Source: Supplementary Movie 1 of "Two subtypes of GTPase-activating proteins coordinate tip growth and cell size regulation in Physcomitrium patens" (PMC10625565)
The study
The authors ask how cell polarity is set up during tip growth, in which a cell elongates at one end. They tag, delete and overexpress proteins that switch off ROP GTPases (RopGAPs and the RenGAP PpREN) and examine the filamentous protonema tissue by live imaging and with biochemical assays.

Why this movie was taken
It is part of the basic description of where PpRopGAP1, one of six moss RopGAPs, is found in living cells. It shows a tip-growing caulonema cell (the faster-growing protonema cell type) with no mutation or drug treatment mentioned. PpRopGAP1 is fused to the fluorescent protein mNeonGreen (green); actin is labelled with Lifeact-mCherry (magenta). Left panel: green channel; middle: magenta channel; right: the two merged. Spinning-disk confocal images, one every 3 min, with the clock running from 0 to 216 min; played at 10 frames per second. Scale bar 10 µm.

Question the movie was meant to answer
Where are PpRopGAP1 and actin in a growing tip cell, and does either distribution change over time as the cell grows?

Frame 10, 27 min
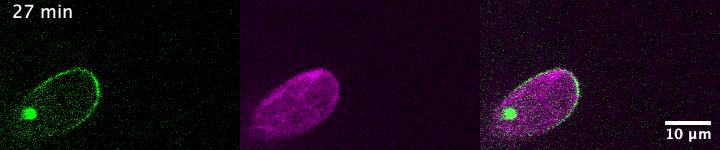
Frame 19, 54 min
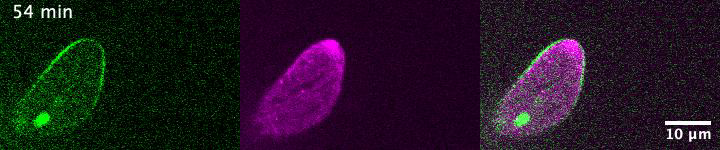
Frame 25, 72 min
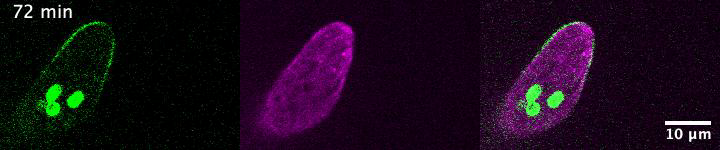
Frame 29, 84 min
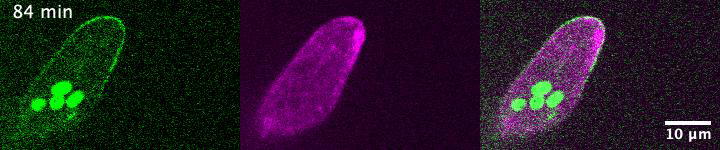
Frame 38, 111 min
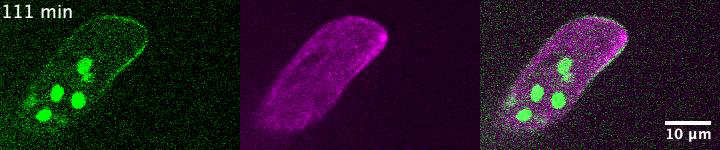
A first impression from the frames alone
PpRopGAP1 may be stronger on the shoulder the cell turns away from, possibly before the actin focus moves. Seen: around 24 to 27 min, as the cell veers toward one side, the PpRopGAP1 line looks heavier on the opposite flank. From about 54 to 78 min that bias is reversed: the line is strong on the shoulder the cell first favoured and weak or gapped on the other, where actin appears at 75 min and toward which the axis then swings. Inference: left-right imbalance of a ROP inhibitor could bias where the growth site moves, and in the second turn the imbalance seems to precede the actin shift by up to about 20 min. The notes describe the gap at the growing point but not this side-to-side bias. Only two turns are seen and the line is noisy.

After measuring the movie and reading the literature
Growth inhibitor sits on a turn's outer side
In one moss tip cell, a protein that switches off the growth signal was brighter on the outer side of both large bends, but smaller later bends did not follow the rule consistently and nothing shows that the imbalance causes the bending.

First, what is missing. Whether PpRopGAP1 imbalance steers a turn needs many turning cells, a membrane dye, an active-ROP marker and a way to move the protein. None is available, and 0 of 4 other movies opened shows a turning tip cell. The movie can show association and order in one cell.

A moss tip cell grows where ROP is active. PpRopGAP1, which switches ROP off, coats the dome and flanks. The first reader saw this coat become lopsided in two opposite turns, and that is right for both. The right side was stronger in 7/7 frames at 9-27 min as growth swung left, and the left in 12/12 frames at 57-90 min as it swung right. The heavier side is the outside of the bend. Green just inside and outside the membrane does not follow turning, so stray light or display scaling is an unlikely cause; tilt is unlikely but not excluded.

It is not a general rule even here. Later turns of 8-15° agree in only 2 of 3 or 2 of 5 episodes, depending on threshold, and after 93 min the correlation with turning fades to -0.16. The overall r of -0.68 comes from two large events.

The claimed lead is weak. The PpRopGAP1 domain trails growth direction by about 12 and 27-30 min in the two turns, while actin moves with growth or slightly ahead. A trailing coat must look heavier on the outside of a bend. In the first turn the bias follows turning by about 3 min. In the second its best lead is 12 min, with a range of -3 to 15, and actin was already leaving the left side as the bias rose. Against simple trailing, the left bias at 51-54 min (0.27, 0.20) far exceeds the follower's 0.03, though it nearly vanishes at 57-60 min. Prediction tests are mixed: turning predicts later bias better at 9 min, bias predicts later turning better at 18 min. So steering is neither shown nor excluded.

In nearly straight Movie 2, bias and small wobbles are unrelated (r -0.07).

The authors describe the core: when growth direction changes, PpRopGAP1 on one flank extends toward the tip, and Fig. 1a shows this second turn with an arrow. Supplementary Fig. 1 and Fig. 9 show no turning bias. In pollen tubes, the exclusion zone of REN4, another ROP1 antagonist, predicts the new direction. What remains new is the measured mirror-image pair and evidence that the coat mostly trails.

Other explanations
1. The imbalance steers the turn. For: left bias at 48-54 min (3-frame z 3.1-4.2), unexplained by a follower; best lead 12 min in the second turn; partial r -0.33 at 18 min. Against: that lead's 5-95% range is -3 to 15 min, and the first turn shows no lead; the bias falls to 0.03 and 0.00 at 57-60 min; actin was already leaving the left side (0.37 at 36 min, 0.02 at 48 min) as the bias rose; later turns inconsistent. The method can see leads: injected leads of -18, 0 and +18 min came back within 3 min. About 15%.

2. A shift of active ROP or RopGEF sets both. For: active ROP1 moves before turning in pollen tubes. Against: no ROP or GEF label here, so untested. About 20%; overlaps with the preferred explanation.

3. Tilt or focus. For: one plane, no membrane dye. Against: green inside and outside does not follow turning; subapical magenta is left-heavy both when PpRopGAP1 is right-heavy (first turn) and left-heavy (pause). About 7%, not excluded.

4. Noise or display scaling. Against: 7/7 and 12/12 frames of opposite sign. For: later small turns disagree. About 3% for the two large turns.

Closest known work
PMC10625565 (source; opened). Same: one-sided PpRopGAP1 redistribution in this very second turn. Differs: qualitative, no opposite turn, no order of events.

PMC6030205 (REN4, Arabidopsis pollen tubes; passages opened). Nearest outside paper. Same: a lateral ROP1 antagonist is asymmetric during reorientation, and its excluded region "predicts the new growth direction"; ren4 tubes are wavy. Differs: REN4 acts by promoting ROP1 endocytosis and is described as a scaffold, not a RopGAP; another cell type and faster.

PMC5698331 (pollen tube guidance; passages opened). Same: active ROP1 shifts before turning; REN1 is a global inhibitor in the model. Differs: no measured GAP shoulder bias in the passages read.

PMC6473103, PMC6322563 (moss ROP/GEF localisation; ROP-regulator RNAi): abstracts only, no turning bias mentioned.

Left as new: a measured mirror-image pair of large turns in one moss cell, and the result that the PpRopGAP1 domain mostly trails.

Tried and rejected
- A 20-min lead: depends on the window. Over the movie the best lead is -3 min (2-10 µm), -6 (2-6 µm) or +18 (5-12 µm); in the second turn +12, -6 and +12. The 5-12 µm flank formed earlier, so this may be geometric.
- Lagged correlation with actin: no clear peak.
- The shape axis makes the bias seem to lead by 15 min, but that axis itself trails growth direction.
- A general rule for every turn: failed in the later small turns. The last, at 207-216 min, lies at the end of the file, where smoothing is least reliable.
- A pure follower: fails at 51-54 min.
- A row-scan of Movie 2 had unreliable edges and was replaced by contour tracing.

